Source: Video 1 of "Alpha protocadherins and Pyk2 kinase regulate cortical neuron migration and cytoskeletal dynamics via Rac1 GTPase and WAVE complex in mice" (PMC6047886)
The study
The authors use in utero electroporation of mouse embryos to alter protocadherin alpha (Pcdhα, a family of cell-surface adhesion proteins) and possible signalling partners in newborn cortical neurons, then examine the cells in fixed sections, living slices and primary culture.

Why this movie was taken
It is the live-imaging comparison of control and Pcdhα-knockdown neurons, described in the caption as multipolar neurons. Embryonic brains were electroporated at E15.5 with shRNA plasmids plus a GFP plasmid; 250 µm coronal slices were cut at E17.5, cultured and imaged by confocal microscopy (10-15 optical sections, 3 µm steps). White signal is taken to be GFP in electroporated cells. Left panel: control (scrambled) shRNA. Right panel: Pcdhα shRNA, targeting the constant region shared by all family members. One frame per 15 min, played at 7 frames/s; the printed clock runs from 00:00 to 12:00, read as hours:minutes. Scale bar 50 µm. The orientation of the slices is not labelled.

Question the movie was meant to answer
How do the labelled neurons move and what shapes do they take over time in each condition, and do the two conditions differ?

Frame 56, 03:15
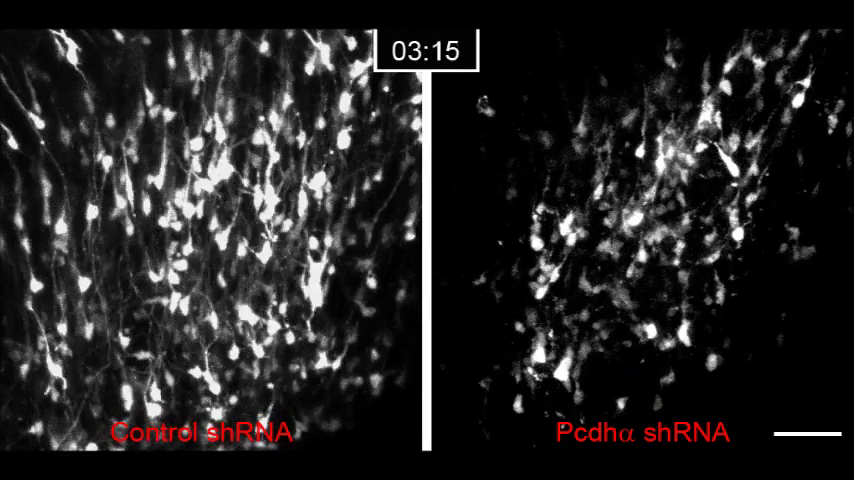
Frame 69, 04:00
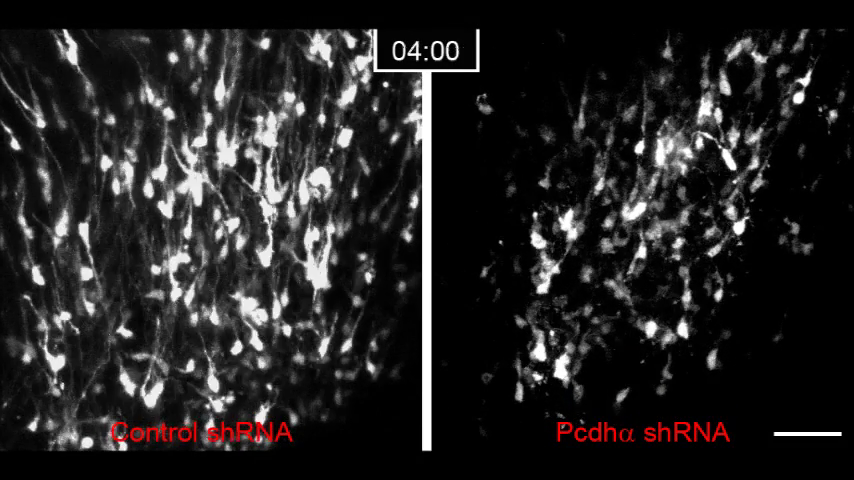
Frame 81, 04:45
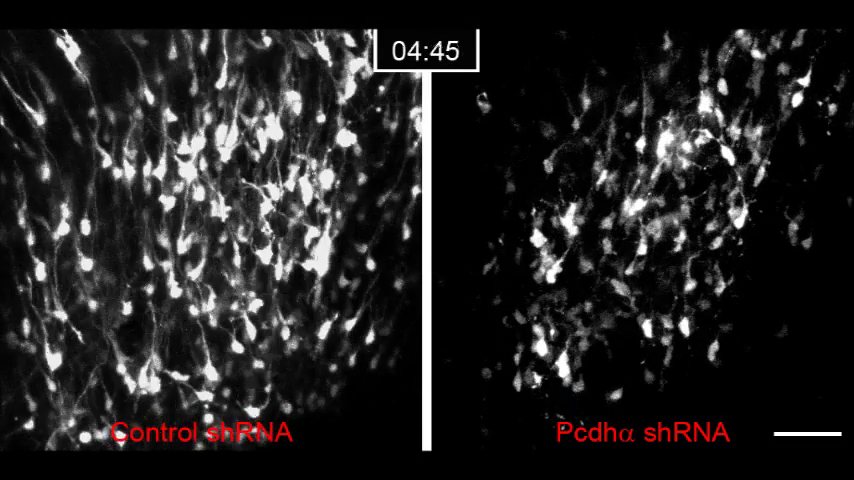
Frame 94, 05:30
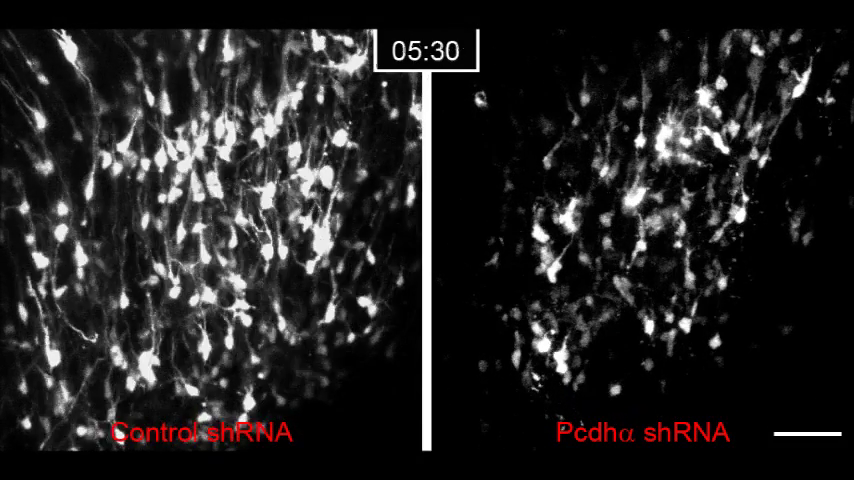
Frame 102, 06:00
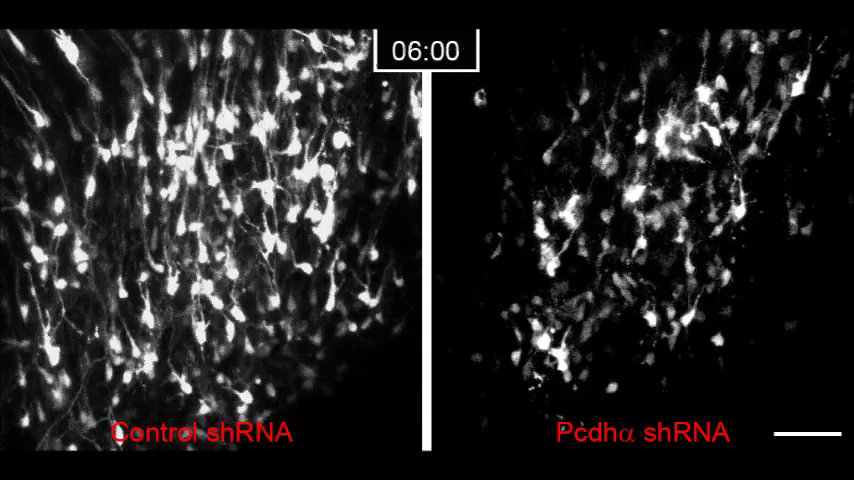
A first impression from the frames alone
A depleted neuron prepares each step normally but waits long before its soma enters the swelling. Seen: a swelling ahead of the soma, joined by a thin neck, persists about two hours before the soma enters it (05:15). A new swelling forms farther along by 06:30 and the soma enters it around 08:00. The step itself is as fast as many control steps. Known: in other migrating neurons a dilation precedes nuclear movement. Inference: the limiting event in this cell is the trigger or force for somal entry, not making the process or the swelling. It is one cell with unknown knockdown strength.

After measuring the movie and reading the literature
Neuron pauses before its body enters a swelling
A migrating mouse neuron in the protocadherin-knockdown slice twice inflated a bulge ahead of its cell body and took about two hours, then a little over one, to move into it; two more cells in that slice may do the same, but controls also pause and nothing yet shows that the knockdown caused the wait.

What is missing comes first: whether knockdown lengthens this wait needs many intervals from both conditions with a nuclear label, knockdown measured per cell, and rescue. This movie has one slice per condition and only GFP, so cause and mechanism are untested.

Cortical neurons migrate in jumps: the leading process inflates a dilation, and the soma then moves into it. In the Pcdhα shRNA slice the uppermost bright neuron does this twice (1 cell, 2 intervals). It is a single body until 02:30, two lobes joined by a neck from about 02:45-03:00, and one body again at 05:15. Conserved area and a continuous neck make it one cell. A second swelling is distinct by about 06:30 and entered at 07:45-08:15, with about 10 µm covered in one 15 min interval. The scale is provisional.

The first reader's account is slightly strong. The first swelling grew until about 04:00, so part of that wait was preparation; the first entry was partial; and the second wait was about half the first.

Controls show that the form and the pausing are ordinary. One control neuron has the same soma, neck and swelling, then jumps about 13 µm; its wait began before the movie. A second control neuron in this movie, and the one in Video 2, pause before advancing, but without a thin neck. None gives a complete thin-necked wait as long as the first knockdown interval.

A further test went partly against calling this merely ordinary. The same lobe-pair detector found pairs lasting two hours or more in 6 of 60 knockdown tracks and 1 of 234 control tracks. Looking at the nine longest in each panel, 3 of 9 in the knockdown slice and 0 of 9 in the control resemble soma, neck and swelling in one cell. Two of those three are censored and unconfirmed. The detector mostly finds neighbouring cells, misses known events, and is biased against the crowded, mobile control, so this is a lead, not a rate.

The paper reports slower knockdown cells (Fig. 1F-H) but I found no swelling or pause analysis. Labelled cells distribute normally in Pcdhα deletion mice, a caution for the shRNA. The nearest work (PMC5532600) already describes the cycle, and shows that dynein or Lis1 loss spares the dilation while impairing nuclear movement; it also reports that lower Rac1 reduces dilation.

Verdict: the sighting is confirmed in one cell. A known cycle with a long, variable pause is most likely (about 65%); a knockdown-specific delay (about 20%) cannot be separated from slice differences.

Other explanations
1. Pcdhα knockdown delays somal entry while sparing process and swelling (about 20%). For: 3 candidate cells against 0 in the long-pair check; intact second step; slower αKD cells in Fig. 1H. Against: 2 of the 3 candidates are censored and unconfirmed; the reader's cell had a second wait about half the first; knockdown per cell is unmeasured; Pcdhα deletion mice show no shift of labelled cells (Fig. 1-supp. 1I).
2. Slice health, density or mechanics, not the shRNA, lengthen pauses (about 15%). For: one slice per condition with very different density. Not separable here.
3. The first swelling was immature or the route unresolved (about 30%, compatible with any of these). For: growth until about 04:00; side branch; forked process becoming one longer process by about 05:15. Against: the second entry proceeded with a forked tip.
4. Second cell or division (about 4%). Against: conserved area, continuous neck, swelling arises from and re-merges with the soma. This rival is much stronger for the two extra candidates, which were not tested this way.
5. Repeated frames, drift or focus (about 3%). Against: repeats removed, drift measured.

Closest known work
Nearest: PMC5532600 (opened), review. Same: dilation forms, nucleus enters, cycle repeats; dynein or Lis1 loss spares the dilation but impairs nuclear movement, the class of defect the reader inferred. Differs: not Pcdhα; loss of Rac1 or POSH reduces dilation, so a Rac1/WAVE route does not simply predict normal swellings. Left as new: only the possibility that Pcdhα knockdown falls in this class, untested.
PMC4595654 (opened): review, same separation of dilation from nuclear movement.
PMC4920171 (opened): classical cadherin disruption leaves leading processes but blocks centrosome and nuclear advance. Differs: classical cadherins; full block.
PMC2440755 (opened): step frequency sets average speed in slow cortical neurons in culture. Differs: in vitro, 2-min sampling, no protocadherin.
PMC3904877 (opened): L1cam knockdown slows locomotion in slices; no swelling wait in passages read.
PMC3062553 (opened): dilation precedes soma translocation; blocking endocytosis impedes it.
PMC11790904 (abstract opening only): membrane tension triggers somal translocation.

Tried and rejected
My first draft called the knockdown-specific reading unsupported. The later detector and inspection went partly against that, so it is now 'cannot tell'. The detector recovered the reader's first interval (03:00, 120 min) but not the second, nor control cell b among its longest tracks, so its counts are not rates of the behaviour. By eye most long pairs in both panels are neighbouring cells. Local drift (51 px) includes migrating neighbours and was not used for speeds. A knockdown cell near (735,200) barely advances 06:00-12:00; its long pair at 09:15 is a rear lobe, not an entry. Treating 05:15 as full entry was rejected: the core shifts until about 06:15.

